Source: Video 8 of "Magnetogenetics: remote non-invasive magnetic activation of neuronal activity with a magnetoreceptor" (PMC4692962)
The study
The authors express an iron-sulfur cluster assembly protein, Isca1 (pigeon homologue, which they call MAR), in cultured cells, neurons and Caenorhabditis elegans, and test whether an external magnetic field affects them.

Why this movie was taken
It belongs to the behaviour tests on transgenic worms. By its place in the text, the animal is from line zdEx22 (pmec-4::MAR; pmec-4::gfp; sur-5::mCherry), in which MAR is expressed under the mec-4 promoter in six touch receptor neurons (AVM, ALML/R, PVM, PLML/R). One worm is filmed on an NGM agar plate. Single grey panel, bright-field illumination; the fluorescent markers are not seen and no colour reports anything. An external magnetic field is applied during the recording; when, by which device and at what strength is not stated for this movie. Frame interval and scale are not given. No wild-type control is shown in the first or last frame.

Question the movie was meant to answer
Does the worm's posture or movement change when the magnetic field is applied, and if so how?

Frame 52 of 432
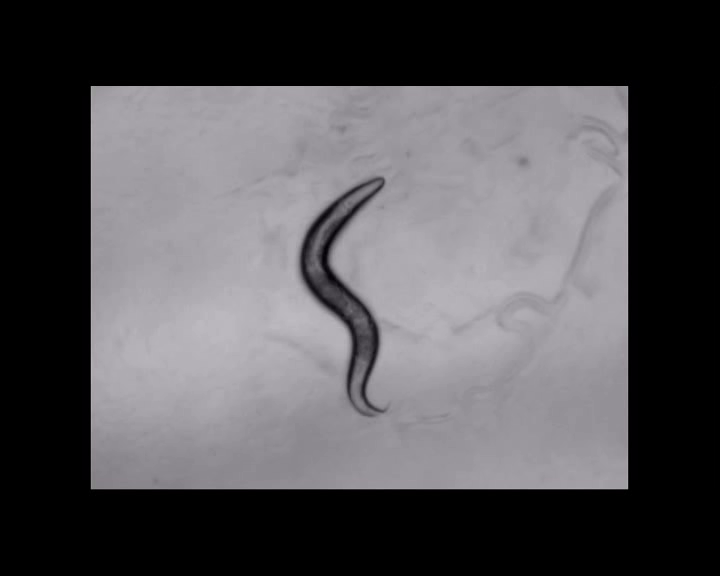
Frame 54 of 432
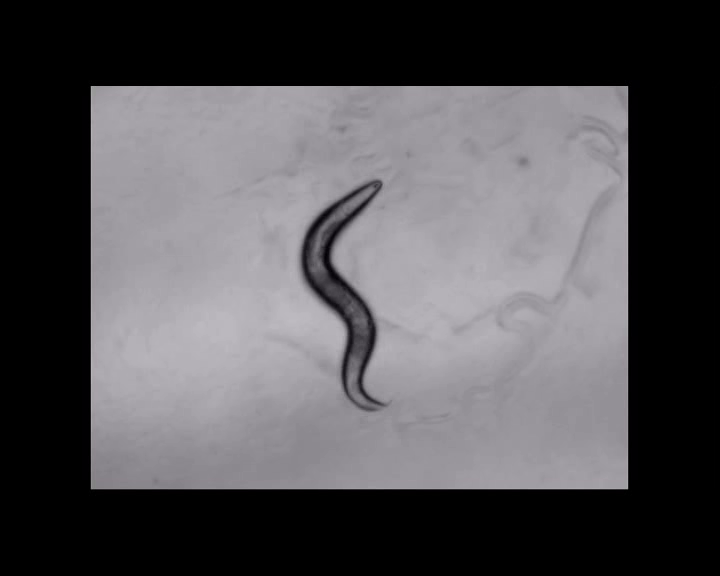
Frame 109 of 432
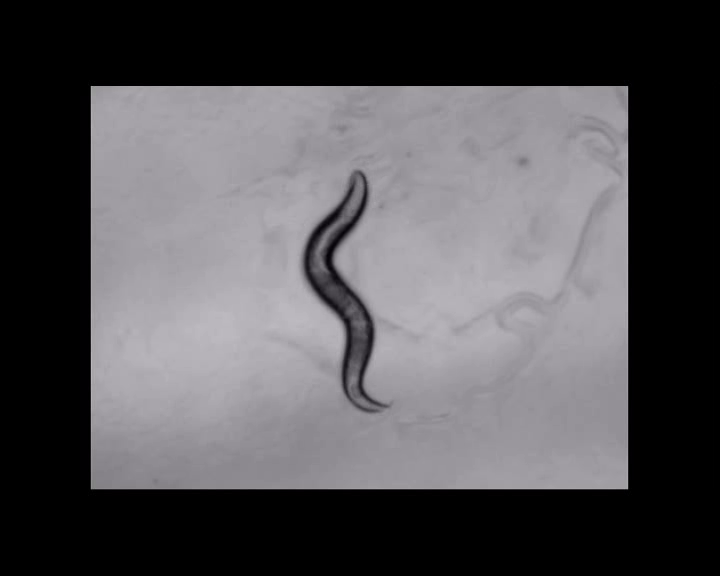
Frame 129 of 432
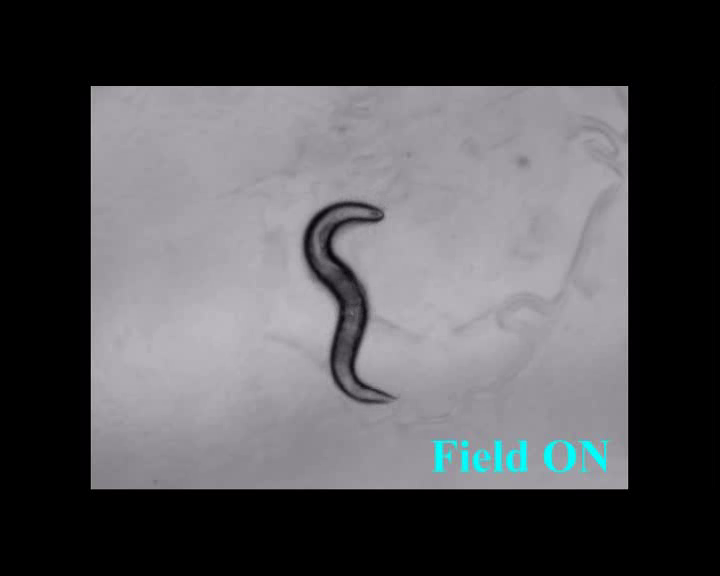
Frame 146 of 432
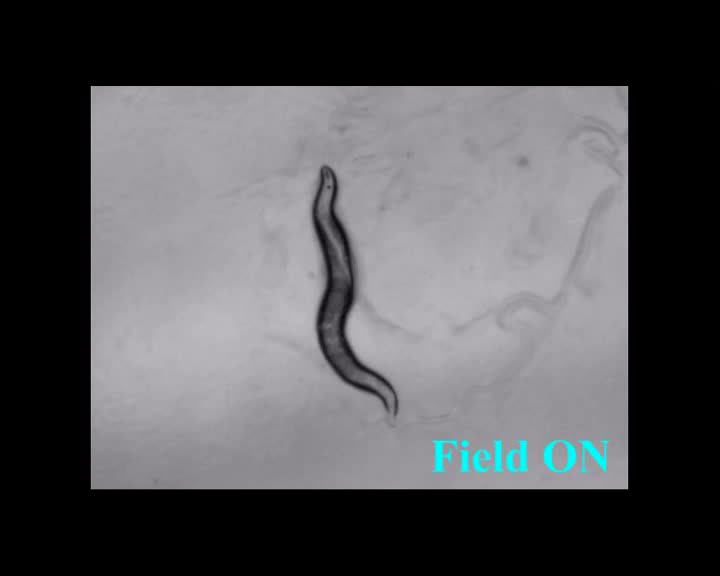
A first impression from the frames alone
First postures under the label closely repeat a pre-label sequence; the two part only when the tail makes a new bend. Seen: before the label the worm hooks its head into the front bend with the tail hooked (74), then half reopens (87). Under the label, 124 nearly matches 87 and 129 nearly matches 74. The earlier episode ends in a head flip and a brief forward wave (99); the later one gains an opposite tail bend by 136 and becomes a full reversal. Inference: the earliest apparent response may be a recurring spontaneous motif, and the event to test is commitment to a tail-led backward wave, some 15-22 frames after the label. The field might bias that decision instead of triggering the movement; chance could also decide it.

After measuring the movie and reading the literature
Worm was already backing up before field label
In one worm said to react to a magnet, a small backward body wave began about 14 frames before the "Field ON" label, paused, and resumed a few frames after it, so the first poses under the label run back through poses just held; the strong reversal starts some 20 frames after the label, and its cause cannot be told from this movie.

Not testable here: cause. There is no sham, no wild type and no second onset for this worm. What follows is one worm and one onset.

The paper offers the movie as a worm thrown into an "omega movement" by a field acting on touch neurons. The first reader noticed that the first poses under the label resemble earlier ones. They do: frame 124 lies 3.8 px from frame 87 and 129 lies 4.4 px from 74, in a worm 285 px long.

The poses come in reverse order. From frame 100 to 130 the best earlier match steps back from 99 to 76 (rho -0.92), and head shape fits the earlier opening phase better than the earlier hooking phase. A bending wave that turns round passes the same shapes backwards, so the resemblance needs no special motif (inference). As a general rule this holds only partly: reversed order is seen at 8 of 9 turns, but only 5 of 9 match within 5.5 px and 2 of 8 fit the previous same-direction bout better. In the sister movie it holds at 1 of 2 labels.

The more useful fact is timing. Body nodes move tail to head from about frame 100, fourteen frames before the label at 114. The wave then rests at 109-117. A head bend at 117 has no close earlier match, and backward motion resumes from 118. The strongest acceleration falls at 133-138 in 7 of 8 fit windows, but a two-break fit adds a weaker break at 118, four frames after the label. That renewal speaks against a purely unprovoked course and I cannot dismiss it. By 22 frames travel is still about the largest earlier excursion (9.7 against 9.4%); by 30 frames it is outside it. Parting is gradual: mid-body nodes pass their old limit at 126-129 and the new tail bend at 136 follows.

Does a cue bias continuation? The off-label backward bouts are small and the three touching the label larger, and the worm is busier under it. But bouts in one worm are not independent and arousal may persist. In the sister movie 2 of 2 labels are followed by a reversal within 10-12 frames with no earlier backward run, so the pre-label start does not repeat, and a label-linked cue stays open. It could be handling or vibration; MagR responses failed to replicate in cells.

Neither text, Fig. 5 nor the supplements viewed show the pre-label phase. Short and long reversals are well known. This is a caution about one video, not new biology.

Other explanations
1. Same head-hook motif replayed in the same order. For: rho 0.86 against 53-75. Against: looser fit, head shape. About 15%.
2. Cue at the label starts the whole movement. For: head bend at 117 and renewed motion at 118, 3-4 frames after the label; in MOESM12 both labelled reversals (2 of 2) follow 10-12 frames after the label from forward or paused crawling. Against, here: backward drift already from 99. About 15%.
3. Cue biases continuation (the reader's idea). For: the backward bouts off label are small (-10.5%, in two or more steps over 6-74, and -7.7% at 366-378); the bout spanning the label reaches -66% and two later ones -23 and -14%; mean wave speed 1.11 %/frame on, 0.33 before, 0.66 after. Against: 2 off and 3 on bouts, one worm, not independent, the first on-bout began off; arousal may persist. About 10-15% for any cue, less for MAR.
4. Cuts or dropped frames: large steps at 196 and 374, none comparable at 99-136; playback rate unstated. About 5%.
5. Tracking error: unlikely.

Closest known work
Nearest: PMC8570696 (passages read): spontaneous reversals fall into short (<0.5 body length) and long classes, long ones more often followed by omega turns; RIM transmitters lengthen reversals. Same: small and extended backward bouts, with extension separately controlled. Differs: no magnet, many animals. Left as new: only that this published video has a backward phase before its label.
PMC6054533 (passages read): touch-neuron responses depend on ongoing behaviour. Differs: controlled optogenetics.
PMC11460506, PMC10617738 (search entries only): turning gates touch-evoked reversals.
PMC5352684 (passages read): no calcium response to fields in MagR cells or neurons; the passages read do not test worms. PMC6240619 (opened): the authors' reply, no new worm test.
PMC9985618 (opened): wild-type worms showed no magnetic orientation; MAR worms not tested.
PMC5016093 (search abstract only; keyword look empty): physical objections to related claims.

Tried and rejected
Single break at the label: SSE 137.8 v 50.7 at 135; but my first conclusion, one break only at 135, was too strong, since two breaks (118, 138) fit better. Retrace as a general rule: narrowed, 5 of 9 turns tight. Label-shift comparison: 75-frame backward travel from the label is in the most backward 2% of starts, 30-frame in 13%; one run dominates and neighbouring starts share it, so these are not p-values. "Full reversal" as travel: the wave moves -62.9% in 113-190 but the body slides only about 16.5% and the centroid at most 7.1%, below the paper's 1/4 body length by my measure, which was not calibrated to theirs. Real-time calibration from Fig. 5e not achieved. Cell movies MOESM6-9 not opened.

